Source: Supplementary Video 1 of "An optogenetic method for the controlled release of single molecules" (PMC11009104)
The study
The authors build and test a light-based tool in cultured mammalian cells. A protein of interest is fused, through the photocleavable protein PhoCl, to a Golgi-resident protein. Near-UV light (405 nm) is meant to cut PhoCl and free the protein. They test this with soluble and membrane proteins.

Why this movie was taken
It belongs to the first test, with a soluble protein. CHO-K1 hamster cells stably express TMEM-PhoCl-FGF2-GFP: the Golgi membrane protein TMEM115, then PhoCl, then FGF2 tagged with GFP. FGF2 is a cytosolic protein that is secreted directly through the plasma membrane. The movie was taken after UV illumination (the methods give 10-s pulses of a 405-nm laser at 2 mW per square mm). It is a single greyscale panel, understood to be the GFP signal, imaged by TIRF, which mainly lights the thin layer of the cell next to the coverslip. 50 frames; the frame interval and the time since UV are not stated. Scale bar 10 µm.

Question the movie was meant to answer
After UV illumination, what FGF2-GFP signal, if any, is seen near the plasma membrane, and how does it behave over time?

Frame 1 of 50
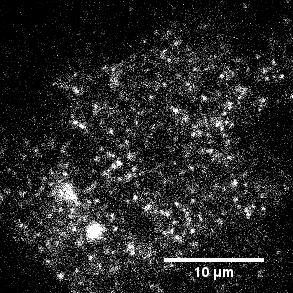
In these CHO-K1 cells, TMEM115 holds FGF2-GFP on the cytosolic face of the Golgi until 405-nm light breaks PhoCl, which should release FGF2-GFP to diffuse through the cytosol. From other work, FGF2 bypasses the ER-Golgi route: it docks at the inner leaflet of the plasma membrane through the Na,K-ATPase and PI(4,5)P2, oligomerises, inserts into the membrane and is captured outside by heparan sulfate proteoglycans. The experiment asks whether light-released FGF2 reaches this membrane, and whether it lingers there or comes and goes.

Already in this first frame, after UV, GFP lies in the thin layer next to the coverslip. Many small, dim puncta are scattered across the cell footprint over a faint haze, as expected if some FGF2-GFP has been freed and is gathering in small clusters at the membrane, with the haze perhaps cytosolic protein. Two much larger patches, the rounder nearly 2 µm across, are too big for single recruitment sites and may be Golgi or endosomal material lying close to the basal membrane, or aggregates.

One frame cannot separate membrane-docked FGF2 from uncleaved reporter on carriers, or from protein already outside, and the faintest specks approach the noise. No pre-UV image is shown, so release itself is inferred.

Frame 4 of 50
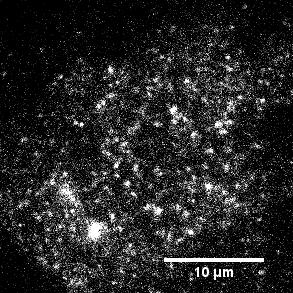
FGF2-GFP at the basal membrane is turning over at many sites while holding at a few. Most faint puncta in one frame have no counterpart in the next, yet a close pair near one edge of the cell and several brighter spots in its central region recur at nearly the same places through frame 4. Puncta that stay put fit protein docked at the membrane better than freely diffusing cytosolic protein. The short-lived ones may be FGF2 that touches the inner leaflet briefly and lets go; in other work on CHO cells such recruitment depended on binding the Na,K-ATPase, and a mutant unable to bind PI(4,5)P2 was recruited normally (PMC7096399). Carriers passing through the illuminated layer, fluorophore blinking, or noise in the dimmest specks would look similar. Without the frame interval, these persistence times cannot be converted to seconds.

The number of puncta and the haze show no clear trend, so nothing suggests net accumulation yet. The rounder large patch stays anchored, as a stationary organelle or aggregate would; its elongated neighbour looks dimmer and looser, perhaps shifting slightly in depth.

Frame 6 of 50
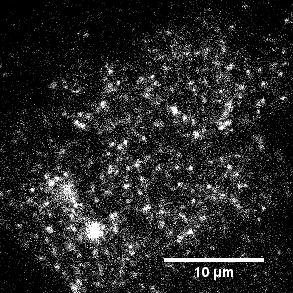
FGF2-GFP continues to exchange at the basal membrane, with no visible net gain, and the longer-lived sites now differ in how they behave. One bright central punctum and the pair near the cell edge persist through all three frames, as expected for protein held at the membrane. Two other bright puncta, in the half of the cell nearer the scale bar, fade almost in place by frame 6. That fits protein unbinding or clusters dispersing, but bleaching, retreat from the illuminated layer, or loss to the outside would look the same, so this is not evidence of secretion.

A group of three puncta is rearranged into a compact, elongated cluster, with a faint curved streak about 1.5 µm long beside it. Such an extended shape is not typical of a single recruitment site; it may be neighbouring docked clusters or a tubular carrier bearing uncleaved reporter. The rounder large patch remains anchored.

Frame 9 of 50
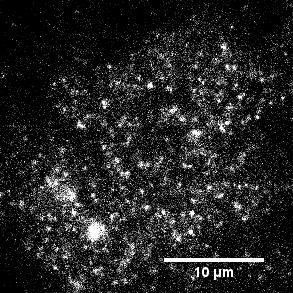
FGF2-GFP at the basal membrane is still being redistributed, with no clear net gain, and the brightest central sites now look less like fixed docking points. The long-lived central punctum is compact in frame 7, then spreads toward a neighbour and is dimmer and more diffuse by frame 9. A nearby spot stretches to nearly 2 µm in frame 7, becomes two-lobed, then gathers into a rounder patch. The cluster beside the curved streak rearranges each frame and ends as smaller spots, the streak gone. Reshaping while staying local suggests neighbouring membrane clusters gaining and losing protein, or tubular carriers or endosomes bearing uncleaved reporter; this weakens the earlier reading of the central punctum as simply held at the membrane.

Elsewhere, the sites near the cell edge recur and look more like stable docking. A compact punctum brightens in frame 9 where signal was weak, possibly new recruitment if it lasts. The rounder large patch remains anchored.

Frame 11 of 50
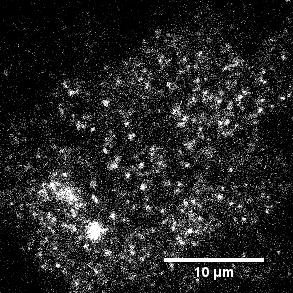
FGF2-GFP at the basal membrane keeps turning over without clear net gain, and most of the change is among the central structures. The diffuse central cluster sharpens in frame 10 into two joined lobes with a faint extension roughly 2 µm long, then breaks into separate spots by frame 11. The neighbouring rounded patch is gone from its place by frame 10, leaving a dimmer spot about 1 µm away. A tubular carrier or endosome bearing uncleaved reporter could do this, although docked clusters flickering side by side might briefly look joined.

The compact punctum that stood out in frame 9 does not last: a dimmer spot remains at its site in frame 10 and is barely distinct by frame 11, so any recruitment was brief or a carrier passed through. By contrast, a punctum toward the periphery and the small pair at the cell edge hold nearly the same places throughout, still the best candidates for docked protein. The large round patch stays anchored.

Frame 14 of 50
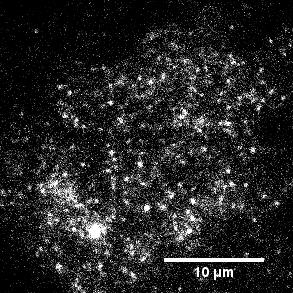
FGF2-GFP keeps exchanging at the basal membrane without clear net gain, and one site now switches on as expected of recruitment. In the central region a punctum that is absent in frame 12 appears in frame 13 and is bright at nearly the same place in frame 14. FGF2 arriving at the inner leaflet, perhaps as a small oligomer, would do this, as would a carrier settling closer to the coverslip or a dark fluorophore turning on.

By contrast, a punctum between the large round patch and the cell centre brightens by roughly two thirds from frames 11-12 to frames 13-14, but it was already bright in frame 1, so this is fluctuation at a long-held site and not new assembly. Nearby, another punctum holds its position through all four frames with fluctuating brightness, a good docking candidate, while one just below it fades.

The central cluster regathers into a patch nearly 2 µm across, condenses into one bright spot about 1 µm wide in frame 13, then loosens again by frame 14. Such rapid remodelling at one location fits an endosome or tubular carrier better than steady FGF2 assembly. The cell-edge pair persists with small shifts, and the round patch stays anchored.

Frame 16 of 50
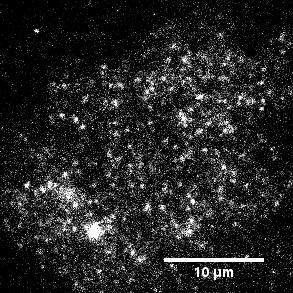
FGF2-GFP keeps exchanging at the basal membrane without net gain, and the site that switched on in frame 13 is still lit through frame 16 at the same place, so this arrival was more than a one-frame flicker. The long-held punctum nearer the round patch is only about 15% dimmer than in frame 14 and stays within its earlier range. Its neighbour, so far a good docking candidate, fades close to background by frame 16, and the inner spot of the cell-edge pair is dark in frame 15 but back in frame 16. A one-frame gap at an unchanged position fits fluorophore blinking or quick re-occupation of one site; a single frame cannot tell these apart.

The central patches briefly join into an irregular band about 5 µm long in frame 15, then separate again by frame 16. Two short streaks also appear nearer the scale bar and are replaced by spots and a patch. Such transient elongated shapes favour tubular carriers or endosomes, probably with uncleaved reporter, though neighbouring flickering clusters remain possible.

An isolated spot beyond the visible cell footprint brightens in place. It may be material on the coverslip, a warning that brightening alone does not prove inner-leaflet recruitment.

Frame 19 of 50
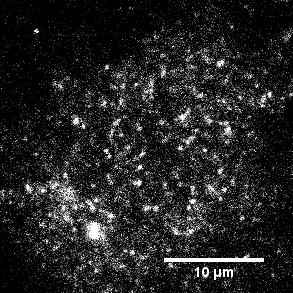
Exchange of FGF2-GFP at the basal membrane continues without net gain, but a subset of sites is now clearly fixed in place. A small compact punctum in the central region holds the same position and similar brightness through frames 16 to 19, as does another nearer the scale bar. The inner cell-edge pair also recurs, while a third spot beside it vanishes after frame 16. Fixed, small sites fit clusters docked on PI(4,5)P2 or already held by proteoglycans, though a tethered carrier would look the same.

The central bright site keeps its position too, condensing in frames 17 and 18, then extending to one side by frame 19. An anchored endosome or carrier could do this, as could a docked cluster with neighbours flickering on and off. Nearby, a patch lines up as a row of spots almost 3 µm long in frame 18 and is diffuse one frame later.

The isolated spot outside the cell stays put, strengthening the case for coverslip-bound material.

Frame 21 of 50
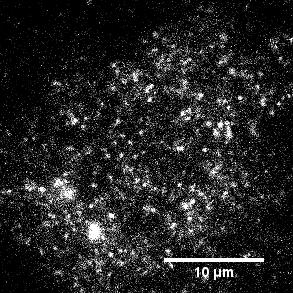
FGF2-GFP continues to turn over at the basal membrane without net gain, and the contrast between small fixed sites and larger remodelling structures holds. The compact central punctum noted earlier keeps its place and brightness through frame 21, and a neighbour recurs beside it, briefly splitting in two, while the row of spots next to that neighbour disperses. Stable anchoring of this kind fits docked or proteoglycan-held FGF2, or a tethered carrier. The inner cell-edge site also persists, while its outer partner becomes diffuse.

The central bright site loosens into a curve, then a broken ring about 1 µm across. An endosome's limiting membrane could look like this, as could a few neighbouring clusters, and noise limits the distinction. Toward the periphery, a streak gains several adjacent spots, and the elongated large patch condenses into two lobes, probably organelle material moving closer to the coverslip.

The isolated spot outside the cell fades and is gone by frame 21, so if it was coverslip-bound material, it was not permanent or has bleached.

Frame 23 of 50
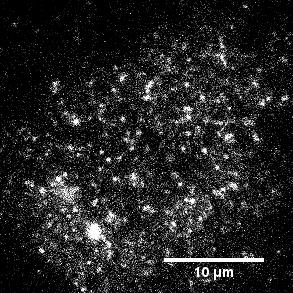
FGF2-GFP keeps exchanging at the basal membrane without net gain, but one of the best docking candidates is now lost. The inner spot of the cell-edge pair, present in nearly every frame since the first, is absent in frames 22 and 23, while its outer partner stays bright as a broader patch. Separate loss of one partner fits two independent docked clusters better than one tethered carrier; unbinding, bleaching or passage to the outside would all end it this way. The compact central punctum stays in place, somewhat brighter by frame 23, and the one nearer the scale bar also holds. Another bright punctum in the central region disappears after frame 21, showing that compactness alone does not predict persistence.

The larger structures change faster. The apparent ring at the central bright site becomes a lobed cluster, then two stacked spots, weakening the endosome-membrane reading and favouring neighbouring clusters or a tubule. The streak with adjacent spots toward the periphery disperses, leaving one spot that broadens into a patch. A thin streak nearly 3 µm long appears elsewhere in frame 23, more like a tubular carrier than a recruitment site. The large round patch stays anchored but gains a faint tail, possibly a tubule.

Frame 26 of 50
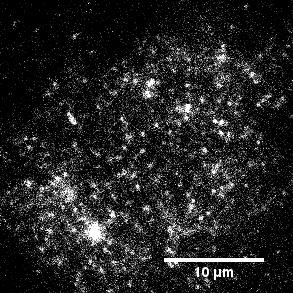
FGF2-GFP keeps exchanging at the basal membrane without clear net gain, and the large round patch now looks more like part of an organelle than an inert aggregate. Its tail is longer in frame 24, remains as a faint line in frame 25, and is largely lost by frame 26. A faint band also leads from the patch toward its elongated neighbour, clearest in frame 25. A Golgi or endosomal tubule carrying uncleaved reporter would fit, though a membrane fold could look similar.

The compact central punctum dims in frame 24, then recovers at the same place. This fits fluctuating occupancy at a docked cluster, but noise or a small depth change could do the same. Outside the cell, the isolated spot that had gone dark in frame 21 is bright again at the same place in frames 24 and 25 and faint in frame 26. Without a cell above it, this is probably fluorophore blinking on the coverslip, so on-off cycles inside the cell need not be binding and release.

The larger structures remodel locally: the thin streak collapses to a patch, a curved streak resolves into two bright neighbouring spots, and a central patch spreads, then separates into several. Near the edge, a spot weakens, then a rod about 1.3 µm long appears there, more like a short tubular carrier than a recruitment site.

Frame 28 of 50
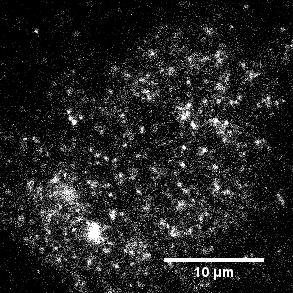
FGF2-GFP keeps exchanging at the basal membrane without net gain, with losses at some sites offset by gains at others. The compact central punctum stays anchored, still the steadiest docking candidate, although it broadens by frame 28. Two small spots below it, weak or absent in frame 26, are brighter in frame 27 and hold their places in frame 28. Brief recruitment and clustering on PI(4,5)P2 could produce this, but two frames cannot exclude carriers or noise. A nearby punctum drifts by roughly 0.5 µm, more than expected for fixed protein. Meanwhile, a bright pair of larger spots in the central region fades progressively into haze.

The rod near the cell edge loosens and resolves into two or three spots by frame 28, so my tubular-carrier reading is weaker and neighbouring clusters are at least as likely. The large round patch stays put without its tail, so the case for a stable organelle tubule is not strengthened.

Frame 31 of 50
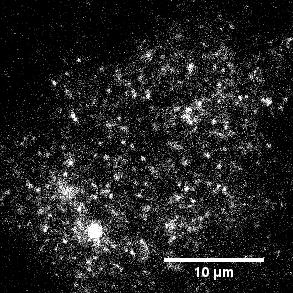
FGF2-GFP keeps exchanging at the basal membrane without net gain, and an occupancy now ends that can be followed from start to finish. The compact central punctum that appeared in frame 13 holds through frame 29, dims in frame 30 and is not distinct by frame 31, about 18 frames at one place. Its abrupt end fits FGF2 unbinding, passage to the outside and dispersal, or bleaching, which GFP signal alone cannot tell apart. Below the cell centre, two compact puncta roughly 0.8 µm apart keep nearly the same places through all four frames while flickering, as anchored clusters, proteoglycan-held protein or tethered carriers would.

The bright central patch breaks into spots, gathers into a band over 2 µm long in frame 30, then loosens, while the bright group beside it fades. Neighbouring clusters or a remodelling endosome remain possible. The cell-edge group lines up as a curved row, then shortens to a rod in frame 31, so even this site is less fixed than I suggested. The large round patch stays anchored.

The isolated spot beyond the cell, which has already gone dark and returned at one place, is lost again after frame 29. Disappearance alone therefore cannot be read as FGF2 unbinding or secretion.

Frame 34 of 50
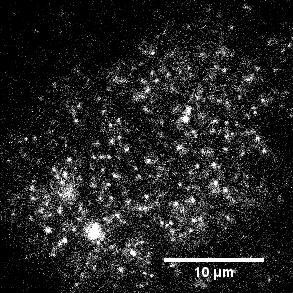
FGF2-GFP keeps exchanging at the basal membrane without net gain, with one small site gained below the cell centre and another lost. A place that is empty at frame 31 and at most faint in frame 32 is bright in frame 33 and stays lit in frame 34, as FGF2 arriving at the membrane would do, though a carrier or a fluorophore turning on would look alike. In the close pair noted earlier, both puncta hold nearly the same places through frame 33; then the brighter one is gone in frame 34 while its dimmer partner stays. Losing one and not the other argues against a single tethered carrier bearing both, and fits separate docked clusters with their own lifetimes, though bleaching or flicker below detection could also remove one. A second pair to its side recurs throughout, with one partner brighter by frame 34, while another spot drifts about 0.5 µm.

The central patch condenses into a rod and then a two-lobed body about 1.5 µm long, more like a persistent tubular or endosomal structure than a single recruitment site. The cell-edge rod holds through frame 33, then loosens into dim spots, so its anchoring is also finite. The large round patch stays anchored.

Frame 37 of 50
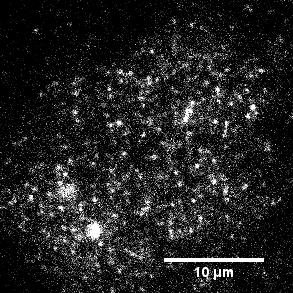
FGF2-GFP keeps exchanging at the basal membrane without net gain, but two small sites now give the clearer docking signature. One punctum below the cell centre holds the same place through all four frames and is bright in frame 37. A site nearer the cell edge, dim in frame 34, brightens in place by frame 35 and stays bright through frame 37. Added FGF2 at a PI(4,5)P2-docked cluster would do this, though a carrier settling closer to the coverslip could too. A comparable punctum near the first is lost after frame 35, so lifetimes still differ widely.

The central two-lobed body merges, straightens into a rod, then lengthens to about 2 µm. That continuity strengthens the tubular or endosomal reading, probably with uncleaved reporter. Thin streaks also replace spots at two other places in frame 37.

The large round patch stays anchored. A spot beyond the cell brightens in frame 35, is not distinct in frame 36, then reappears, so flicker occurs without any membrane docking.

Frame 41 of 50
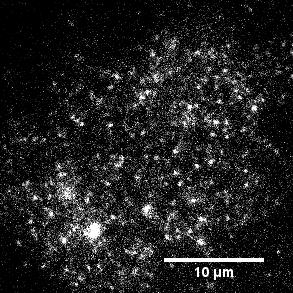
FGF2-GFP keeps exchanging at the basal membrane without net gain, and a central site vacated after frame 35 is occupied again. A weak spot returns there in frame 38, is brighter in frames 39 and 40, and remains lit in frame 41 with little loss of signal, though its shape is looser. FGF2 docking again at a preferred place would do this, although a carrier pausing near the coverslip or a blinking fluorophore would look similar. The docking candidate below it stays anchored through frame 41, broadening only briefly. The cell-edge site I called sustained is not distinct in frame 39 and is bright again by frame 41, so its occupancy is intermittent.

The central rod branches in frame 38, spreads as three arms in frame 39, then breaks into spots and haze. Branching and break-up suit a remodelling endosomal or Golgi-derived tubule, probably with uncleaved reporter, better than a single recruitment site. Nearer the round patch, which stays anchored, a bright spot about 1 µm wide re-forms at a place that has held signal since frame 1, so it is a long-lived site brightening again and not a new structure.

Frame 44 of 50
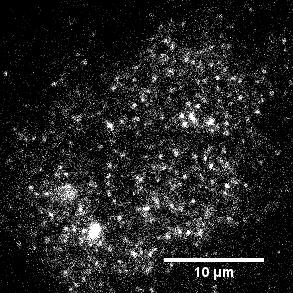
FGF2-GFP keeps exchanging at the basal membrane without net gain, and the central site re-lit in frame 38 remains occupied while a docking candidate below it is lost. The central punctum becomes two-lobed in frame 42, gathers into its brightest, most compact form in frame 43, then returns in frame 44 to about its frame-41 level, so these frames show fluctuation within one continuing occupancy. FGF2 joining and leaving a cluster would fit, as would a carrier moving slightly in depth. The punctum below it, lit since frame 33, weakens in frame 42 and is gone in frames 43 and 44, having lasted about ten frames. Unbinding, bleaching or passage to the outside would all look alike. Another site, nearer the scale bar, still holds its position throughout.

The bright spot nearer the round patch loosens in frame 42, is more compact in frame 43 and smaller by frame 44, again fluctuating at its long-held place. The central structure condenses from haze into a bright patch in frame 43, then separates into several spots. Repeated regathering at one place fits a remodelling endosome or tubule, but clustered docking sites remain possible. The round patch stays anchored.

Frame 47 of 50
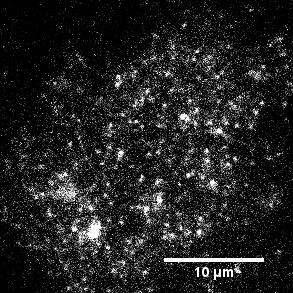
FGF2-GFP keeps exchanging at the basal membrane without net gain, and two established sites end while two others brighten. A punctum above the scale bar that has been lit in most frames since frame 9 drops out in frame 45 and stays absent through frame 47. The central site re-lit in frame 38 weakens in frame 46 and is gone by frame 47. Such abrupt ends fit unbinding, dispersal after crossing, or bleaching. Below the cell centre, one spot is weak in frames 45 and 46 and bright by frame 47; another strengthens from frame 45 to frame 47, about 1.6 µm from a neighbour that flickers in place. FGF2 joining membrane clusters would fit, but so would carriers settling nearer the coverslip, and the rise is too recent to show whether it lasts.

The central spots merge into a patch in frame 45, loosen, then condense to a compact spot by frame 47, another regathering at one place. In frame 45 a curved streak briefly bridges the anchored round patch and its elongated neighbour. Its return after the faint band seen earlier modestly favours both being parts of one tubulating organelle, probably with uncleaved reporter.

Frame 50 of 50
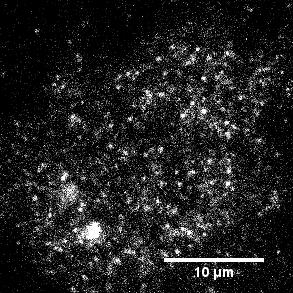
FGF2-GFP ends the movie still exchanging at the basal membrane, with no net gain: signal over the cell outside the large patches has fallen by about 12% since the first frames, as slow bleaching would do, though net loss of protein cannot be excluded. The recent brightening below the cell centre did not last. The brightest of those sites weakens in place by frame 50, while about 1.6 µm away another punctum appears in frame 48 and holds, bright, through frame 50. Local loss beside local gain fits FGF2 clusters assembling and dispersing independently, though carriers, blinking and bleaching remain alternatives.

The compact central spot spreads into a patch, then gives way to separate small puncta, while its neighbouring patch enlarges and disperses; clustered docking sites now seem as likely as one organelle. The round patch stays anchored. A punctum beside its elongated neighbour, held at nearly the same place since frame 1, becomes brighter and longer in frames 48-50.

Overall, this movie shows post-UV puncta with mixed lifetimes, consistent with membrane recruitment that is brief at most sites and long at a minority. It does not show light-dependent release or secretion, which would require pre-UV images or uncleavable controls, and cell-surface detection, respectively.

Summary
TMEM115 holds FGF2-GFP on the cytosolic face of the Golgi; 405-nm cleavage of PhoCl should free it to diffuse. In other work, FGF2 is first recruited to the inner leaflet by the Na,K-ATPase, then binds PI(4,5)P2, oligomerises, crosses and is captured by surface heparan sulfate proteoglycans (PMC7096399, PMC9010882).

After UV, GFP already forms scattered puncta near the coverslip in frame 1. Through frame 50 these exchange without net gain; signal over the cell outside the large patches falls by about 12%, as slow bleaching would do. The dimmest specks recur in the next frame barely more often than chance (14% against 10%), the brightest in 56% of cases. A minority last long: about 140 stretches of eight frames or more can be followed, against one when frames are randomly shifted. Some begin and end within the movie: a central site is lit in frames 13-30, one below it in frames 33-42, and another central site in frames 38-46. These behaviours fit FGF2 binding, clustering and leaving, but carriers, blinking and bleaching remain alternatives.

Larger structures remodel faster, becoming rods, branches and streaks, probably endosomal or Golgi-derived membrane carrying uncleaved reporter, although flickering neighbouring clusters could look similar. One round patch about 2 µm wide stays anchored throughout; its core is too bright on this display to follow its intensity.

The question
The movie answers the question partly. After UV, FGF2-GFP signal is present in the layer next to the coverslip as many small puncta over faint haze, in every frame from 1 to 50. The puncta are dynamic, with mixed lifetimes and no accumulation: most are brief, some hold for ten to twenty frames, and a few places are occupied for nearly the whole movie. This is consistent with recruitment to the plasma membrane. The movie cannot show that UV caused it, because pre-UV and uncleavable controls are absent, nor that protein reached the outside. Without the frame interval, dwell times cannot be given in seconds, so they cannot be compared with the roughly 200 ms reported for FGF2 crossing the membrane in living cells (PMC9010882).

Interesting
1. Certain sites are occupied for nearly the whole movie. A punctum between the round patch and the cell centre is lit in about 45 of 50 frames, and one beside the elongated patch in about 47. They could be lasting docking platforms, proteoglycan-held FGF2 or tethered carriers. I am sure of the persistence, unsure of the cause. In other work, mutants impaired in Na,K-ATPase binding or in oligomerisation (C95A) were recruited poorly, while a PI(4,5)P2-binding mutant was recruited normally (PMC7096399, PMC10945597). Comparing these mutants, GFP alone and heparinase treatment would test it.

2. The anchored round patch grew a tail in frames 23-25, with a band to its neighbour clearest in frame 25 and a curved streak between them in frame 45. Both may belong to one tubulating organelle retaining reporter; confidence is low to moderate. Golgi and endosome markers and an uncleavable construct would test this.

3. A spot beyond the visible cell footprint switches on and off at one place: bright in frames 15-19, 24-25, 27-29, 35, 37-38 and 50, faint or dark between. This is probably a blinking fluorophore on the coverslip, and shows that on-off cycles need not be binding and release. It may be debris, or secreted FGF2 bound to deposited matrix; confidence in the latter is very low. Cell-free areas, heparinase and non-permeabilised anti-GFP labelling would help.

